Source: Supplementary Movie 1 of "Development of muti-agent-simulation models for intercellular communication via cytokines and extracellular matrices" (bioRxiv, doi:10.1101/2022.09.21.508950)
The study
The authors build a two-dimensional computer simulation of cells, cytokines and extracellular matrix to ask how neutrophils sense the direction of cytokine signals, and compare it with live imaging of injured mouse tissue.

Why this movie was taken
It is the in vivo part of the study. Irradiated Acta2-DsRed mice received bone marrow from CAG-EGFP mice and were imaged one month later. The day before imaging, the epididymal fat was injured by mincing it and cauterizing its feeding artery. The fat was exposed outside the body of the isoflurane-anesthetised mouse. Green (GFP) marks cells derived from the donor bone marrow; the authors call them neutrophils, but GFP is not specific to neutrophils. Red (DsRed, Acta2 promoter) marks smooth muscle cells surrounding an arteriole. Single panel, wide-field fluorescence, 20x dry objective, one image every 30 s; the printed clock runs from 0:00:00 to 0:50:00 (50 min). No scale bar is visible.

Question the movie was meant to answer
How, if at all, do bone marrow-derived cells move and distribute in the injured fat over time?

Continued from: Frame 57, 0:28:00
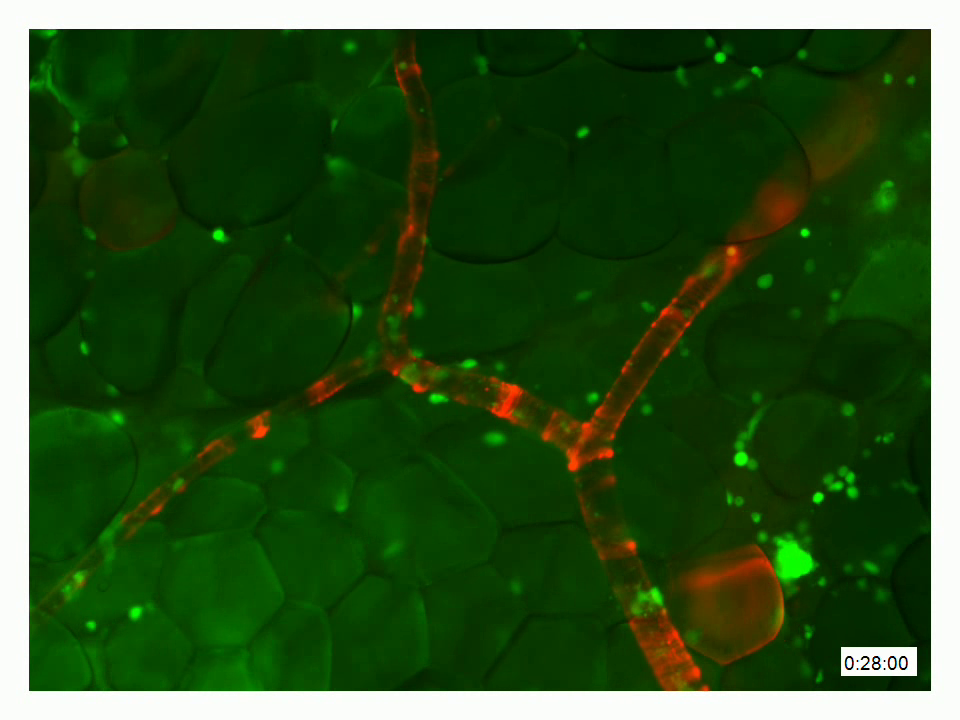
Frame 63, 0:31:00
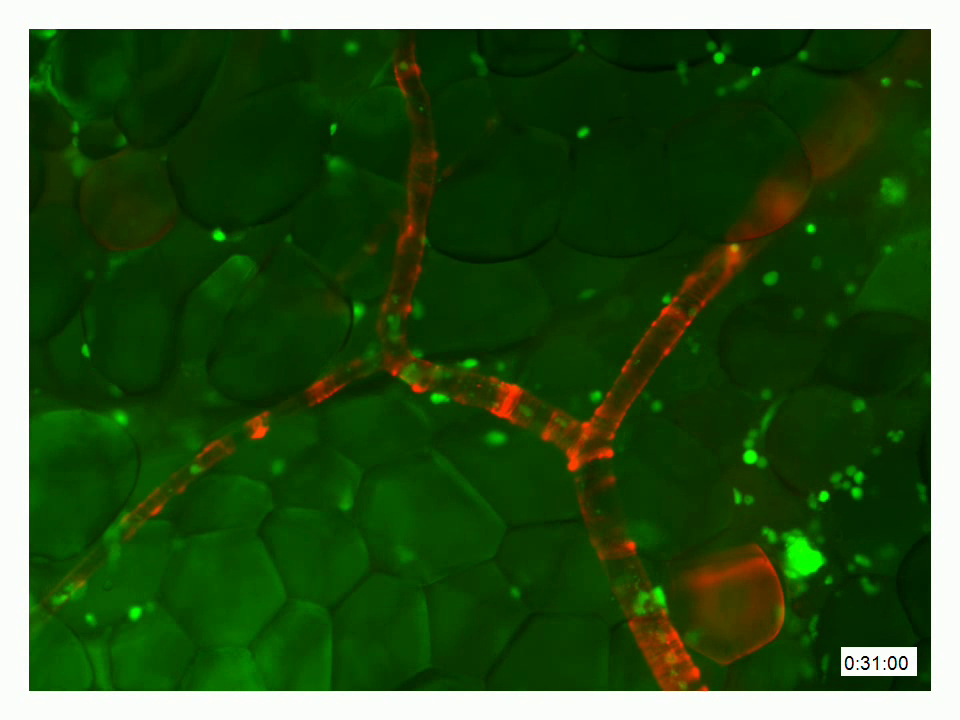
The leukocyte that left the stationary pair has now reached the cluster's border, the end of a sustained journey. It crawls about one to one and a half cell lengths relative to the pair, mostly by 29:30, then stays against a GFP cell already lodged there. The two bodies remain distinguishable from the main mass, so this is arrival at the periphery, not proven entry. A stop on contact would fit adhesion to neighbours or a strong local signal, though neither is tested here.

The cell that threaded through the round group comes out on its cluster-facing side: it is stretched toward the brightest round cell by 29:00, overlaps it at 29:30 and emerges beyond it by 31:00. The round cells do not move. This is a second leukocyte that passes stationary neighbours and keeps an inward heading.

On the far side, an elongated cell also moves slightly inward. At 29:00 only the DsRed signal shifts, briefly overlapping adipocyte and cluster, and at 31:00 only the GFP signal jumps, parting them. These opposite one-frame shifts fit breathing, so neither the overlap nor the gap marks a real change in contact.

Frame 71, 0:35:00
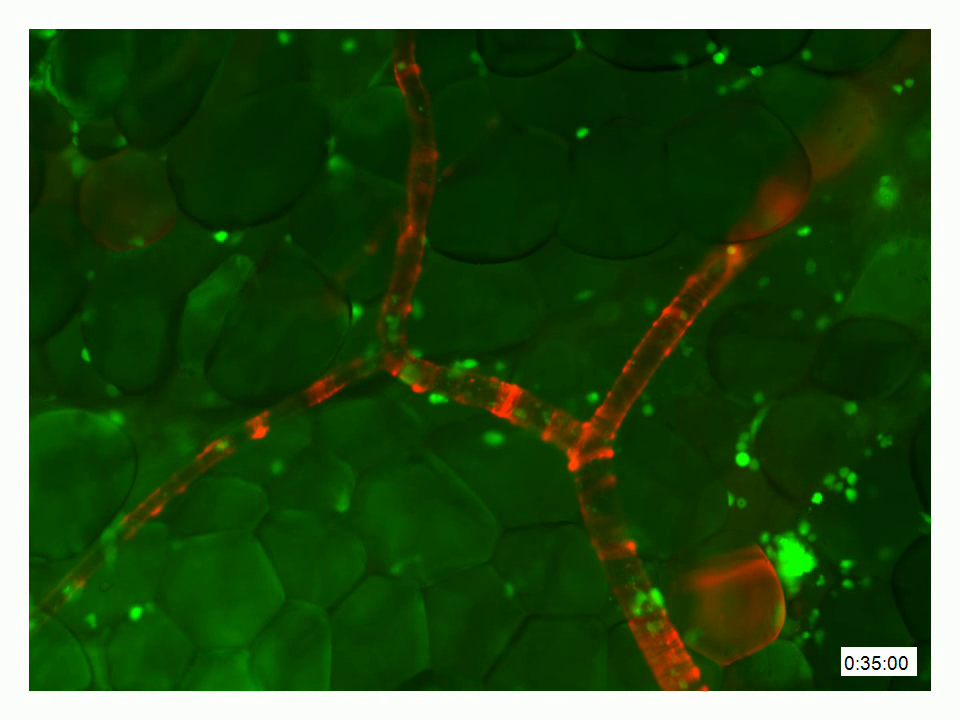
Leukocytes continue to close in on the cluster from at least three sides. The GFP features return toward the arteriole by 31:30 and then hardly move, so the later advances are active.

On the far side, two elongated GFP cells advance inward by roughly one cell length and round up, while the small cell at the cluster's edge changes shape but stays in place. The cell that passed the round group crawls on toward the cluster by about two cell lengths. It can be followed in every frame until it meets a blurred body near 33:30, and a single sharper cell then lies just outside the cluster by 34:30. It is probably the same cell, though overlap leaves some doubt.

At the border nearest the stationary pair, the two touching bodies first look like one round cell; from 34:00 a thin, stretched cell draws out of it and slips into the space between cluster and adipocyte, leaving one round cell behind. Crawling along the cluster's flank explains this well. Inward movement from several sides strengthens the case for local attraction, but entry is not yet shown. String and pair stay put.

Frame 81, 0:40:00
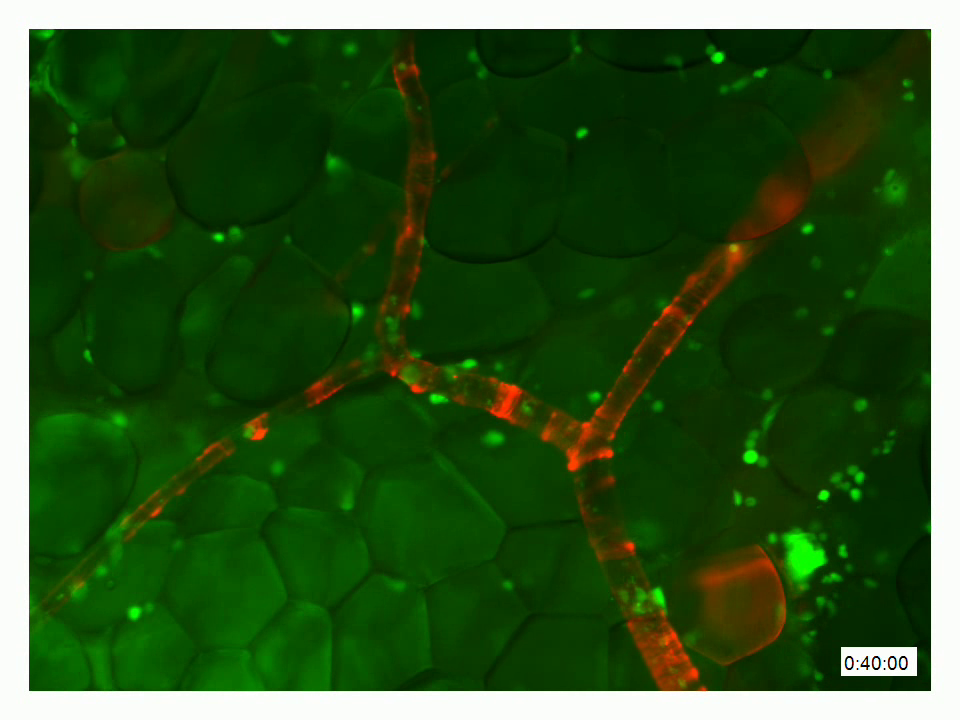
Two leukocytes merge with the cluster's outline, and another closes in from its far side. At about 36:00 the cell that had passed the round group touches the string-facing edge and then flattens along it, becoming an elongated bright body continuous with the cluster by 37:00. At the same time the stretched cell between cluster and adipocyte moves onto the flank and becomes a new lobe there by 36:30. The cluster's bright area grows by about a tenth while the round group's does not, so joining is better supported than defocus, although depth within the cluster stays unresolved. Spreading on arrival would fit adhesion among clustered leukocytes.

On the far side, the lower of the two rounded GFP cells stretches out and crawls until it touches the small cell at the cluster's edge, gaining nearly two cell lengths beyond tissue drift. The upper one advances less and becomes elongated. Both are probably guided by a local attractant. Farther down, another cell approaches by about one cell length.

At 38:30 only the DsRed-rimmed adipocyte shifts, overlapping the cluster for one frame; at 40:00 only the GFP features jump, by about half a cell width. The pair and round group keep their spacing, so recruitment remains selective.

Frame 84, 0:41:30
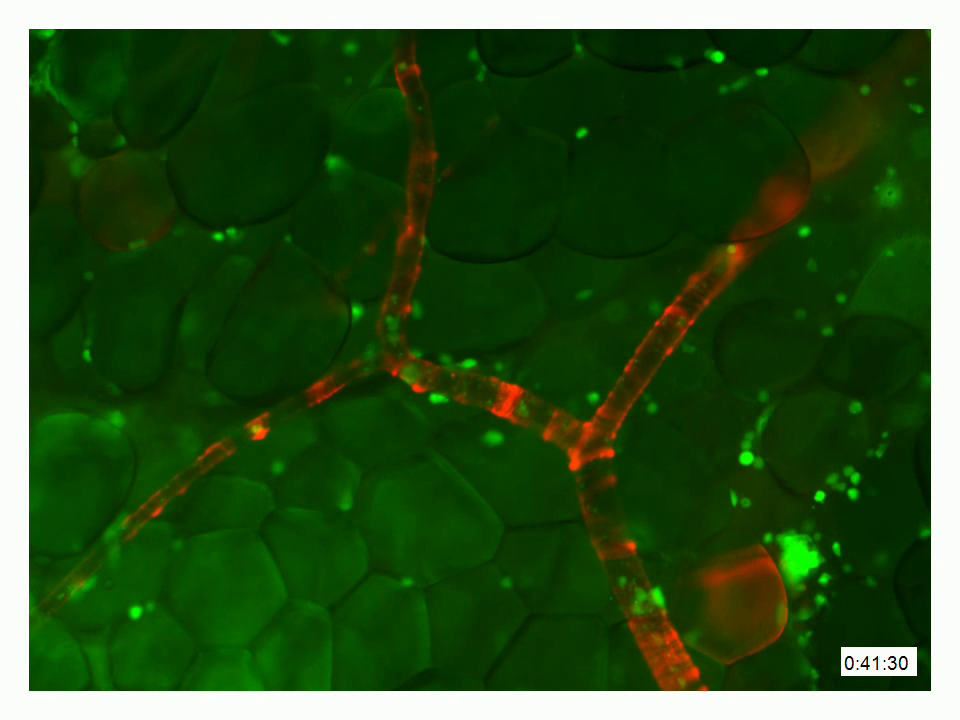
Active approach to the cluster pauses. The GFP features return by about half a cell width by 40:30, then string, pair and cluster hold still. The cluster again appears pressed against the DsRed-rimmed adipocyte, but that adipocyte itself barely moves.

The leukocytes on the cluster's far side change shape rather than gain ground. The upper one smooths into a spindle but moves no further than the tissue carries it. The lower one, stretched against the small edge cell at 40:00, becomes a single compact body by 41:00. It has probably retracted its rear after arriving, as crawling leukocytes do between steps, although the two cells may simply overlap. Below them, two bodies become one bright compact cell, by contraction or by one leaving focus.

No cell is seen entering the cluster, and the round group keeps its spacing.

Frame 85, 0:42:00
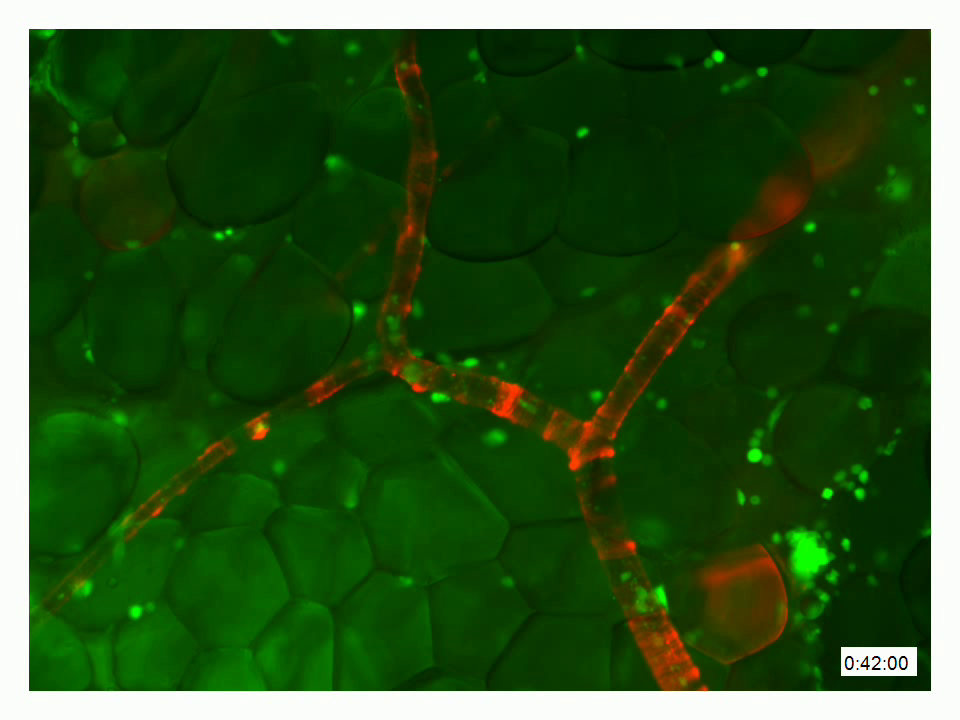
The GFP features jump away from the arteriole again within 30 s, and this passive motion dominates. String, pair, round group and cluster shift together by up to nearly a cell width, and dim adipocyte outlines go with them, while the DsRed-banded vessel and DsRed-rimmed adipocyte stay exactly in place. A breath during the GFP exposure would explain this, so the gap that reopens between cluster and adipocyte is probably apparent. No cell is seen joining or leaving the cluster.

Active movement is limited to shape. The spindle on the cluster's far side shortens, and the compact cell below it becomes irregular and lobed. Both ride with the cluster and gain no ground, so these are probably leukocytes remodelling their actin between steps, though tilt could contribute. The next cell down narrows its gap to the cluster slightly. That could be crawling, but uneven stretching of the tissue would explain it equally well. Beneath it, a large rounded GFP body becomes faintly visible, probably through refocusing.

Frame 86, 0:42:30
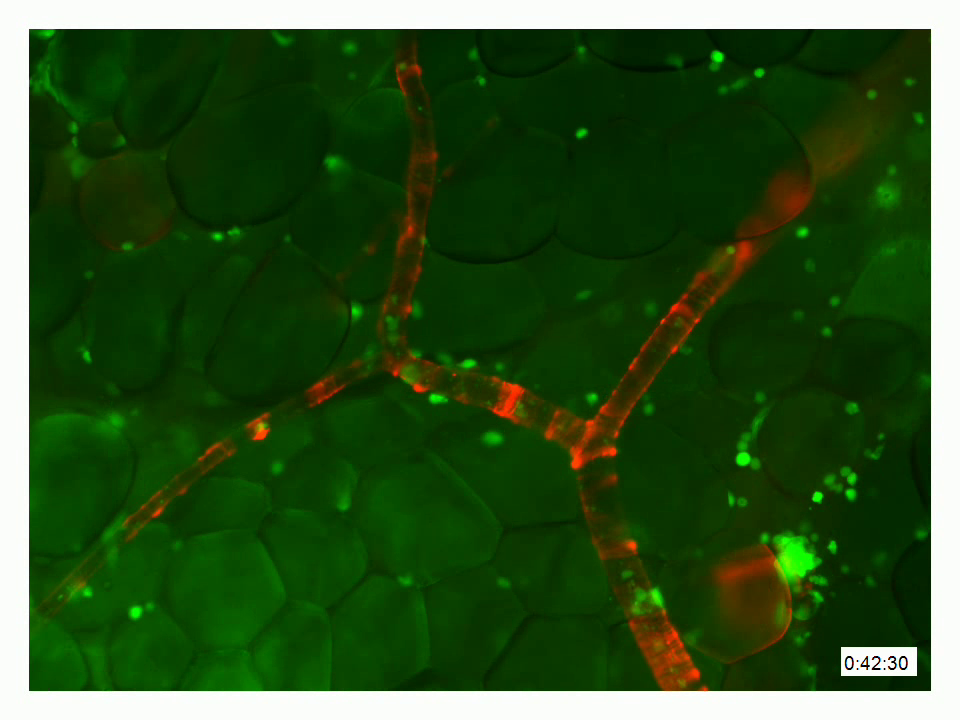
The two signals swap displacement, which dominates this half-minute. The GFP features return toward the arteriole by about one cell width, reversing the last jump, while the DsRed-rimmed adipocyte and distal right arteriole branch lurch the other way by about half a cell width. The adipocyte's rim now overlaps the cluster, but if the two signals are recorded at slightly different moments of a breath, this overlap shows neither contact nor depth. For the same reason, the shift between the branch and a GFP cell over it cannot tell whether that cell lies inside or outside the vessel, and it is not crawling.

Active change again appears mainly as shape on the cluster's far side. The irregular, lobed cell stretches into a two-part body, its cluster-facing end advancing about half a cell width, and the next cell down also lengthens toward the cluster. Renewed protrusion after a pause would explain this, though tilt or refocusing could contribute. The spindle above mostly rides with the cluster. No cell visibly enters it, and string, pair and round group keep their spacing.

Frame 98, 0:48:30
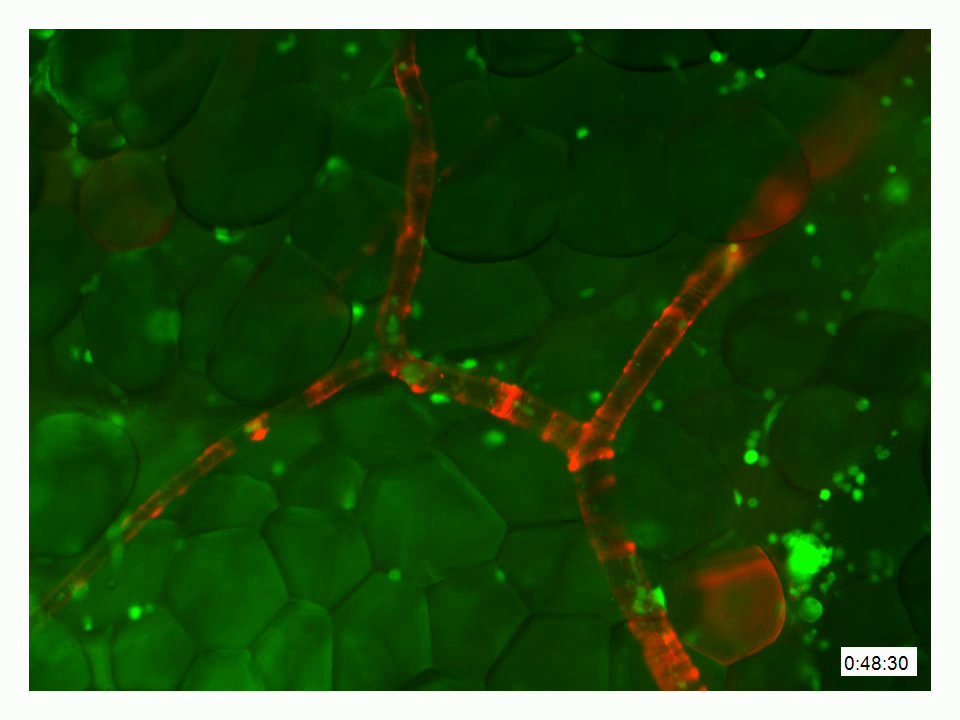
The cluster gains leukocytes at its edge on the far side. First, the stretched two-part body bridges to it by 43:00–43:30; by 44:00 its leading part is indistinguishable from the cluster and one smaller round cell remains outside. One of two overlapping cells has probably joined, although a protrusion that was withdrawn remains possible. The next cell down extends a thin process toward the cluster at 44:00 and later retracts it, as a probing leukocyte would.

Then the spindle above rounds up, points inward and crawls about one to one and a half cell lengths. It touches a small lobe at the cluster's edge at about 46:00 and merges with it by 47:30, leaving a lobed projection. The GFP features hold nearly still throughout, so this is active migration. Contact is well supported; entry into the cluster is not. The remaining two crawlers then form a bent, elongated chain just outside.

A large, smooth, round GFP body below the cluster, about two leukocyte widths across, turns from dim to sharp by 47:30. It keeps its place, so it was probably refocused rather than recruited, and could be a swollen macrophage or autofluorescent debris. The adipocyte overlap ends at 43:00, and the GFP jump at 48:30 again spares the vessel. String and round group keep their spacing, so attraction still appears local and selective.

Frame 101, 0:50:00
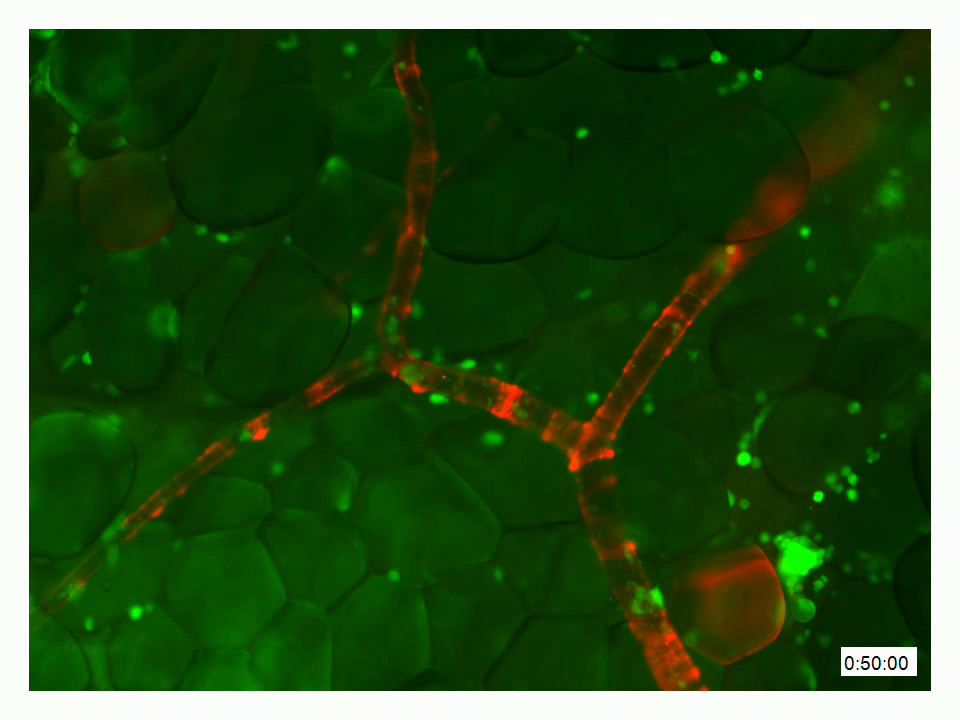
The movie ends with leukocytes still gathered at the cluster's edge. The GFP features return by under one cell width by 49:00, while the DsRed vessel holds still, and the large round GFP body returns with them.

Beyond that, changes are small. The projection left by the arriving spindle blends more smoothly into the cluster, probably as the cell spreads or adheres. A dim GFP cell just outside elongates and closes most of its gap there, though refocusing may contribute. The bent chain contracts into a compact, touching couple without clearly gaining ground.

Across 50 minutes, the cluster's bright GFP area roughly doubles. Some of the early growth could be focus, but it still increases by about 40% after 12:30, when the neighbouring round group shows no growth, and several cells were seen to reach it. Some GFP cells thus crawl intermittently and converge locally on the cluster, while others stay put or head elsewhere. This fits short-range attraction, possibly chemokine or LTB4 relay as in neutrophil swarms (PMC9038224), but neither the attractant nor neutrophil identity is shown.

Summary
One day after injury, donor marrow-derived GFP cells, probably many of them neutrophils, have already entered the fat and lie scattered among adipocytes and along a DsRed-labelled arteriole. Such leukocytes crawl by extending the front and retracting the rear, and can be guided by attractants from damaged tissue or other leukocytes (PMC9038224). Here some crawl intermittently while others stay put.

Several converge on one intense GFP patch. A neighbouring cell touches it by about 9:00. Three more arrive from different sides by about 19:00, including one that had crawled about five cell lengths between 3:00 and 9:30. A cell that starts beside the right arteriole branch travels roughly ten cell lengths, past the string and through a stationary pair, to the cluster's border by 29:30. Another leaves the field edge at about 21:00, threads through the round group and reaches the cluster at about 36:00. Further cells make contact at 43:00–44:00 and 46:00–47:30. The cluster's bright area roughly doubles, and still grows by about 40% after 12:30 while the round group does not.

Brief jumps recur, for example at 1:30, 14:00, 21:30, 40:00 and 48:30 in GFP and at 19:30, 29:00, 38:30 and 42:30 in DsRed. After 5:30 each moves one signal while the other stays still or is only returning. The signals were probably recorded in turn while breathing displaced the tissue, so apparent sliding, gaps and overlaps between cluster and DsRed-rimmed adipocyte are unreliable. The arteriole shows no obvious diameter change.

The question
The movie answers the question partly. GFP cells are unevenly distributed and some crawl actively: they change shape, gain on or pass stationary neighbours, and reverse. Local convergence on one cluster is well supported by arrivals from several sides between 9:00 and 47:30. It is not field-wide: the string and most round cells keep their places, cells follow one another out along the left branch, one reverses in the right branch, and one joins a separate small group over the lower trunk.

The movie does not establish chemotaxis, how cells sense direction, the attractant or neutrophil identity. Growth of the bright area with visible arrivals supports net local accumulation, but overlapping depths and refocusing leave cell numbers and entry into the cluster unresolved.

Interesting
First, motile and stationary GFP cells sit close together, and two crawlers pass through stationary groups (the pair at 23:30–26:00, the round group at 25:00–31:00) on their way to the cluster. This could reflect different cell types, adhesion, death or attractant sensitivity. The contrast is fairly certain; its cause is not. Ly6G and CX3CR1 labelling, a death dye and LTB4-receptor blockade with drift-corrected tracking would test it.

Second, DsRed-like signal rims an adipocyte near the cluster, and a second adipocyte is also reddish. Acta2-positive stromal cells might wrap it, or a dying adipocyte might be autofluorescent or have trapped released protein. The rim is clear, its meaning uncertain, and its contact with the cluster cannot be judged from signals displaced at different moments. Simultaneous two-colour imaging, perilipin staining and DsRed-negative controls would help.

Third, a large, smooth, round GFP body, about two leukocyte widths across, is sharp below the cluster from 47:30. A faint ring lies at nearly the same place at 3:30–6:00, so it was probably there all along and came into focus. It could be a swollen macrophage, a dying cell or autofluorescent debris; I am unsure. Confocal stacks with F4/80, lipid and death dyes would distinguish these.

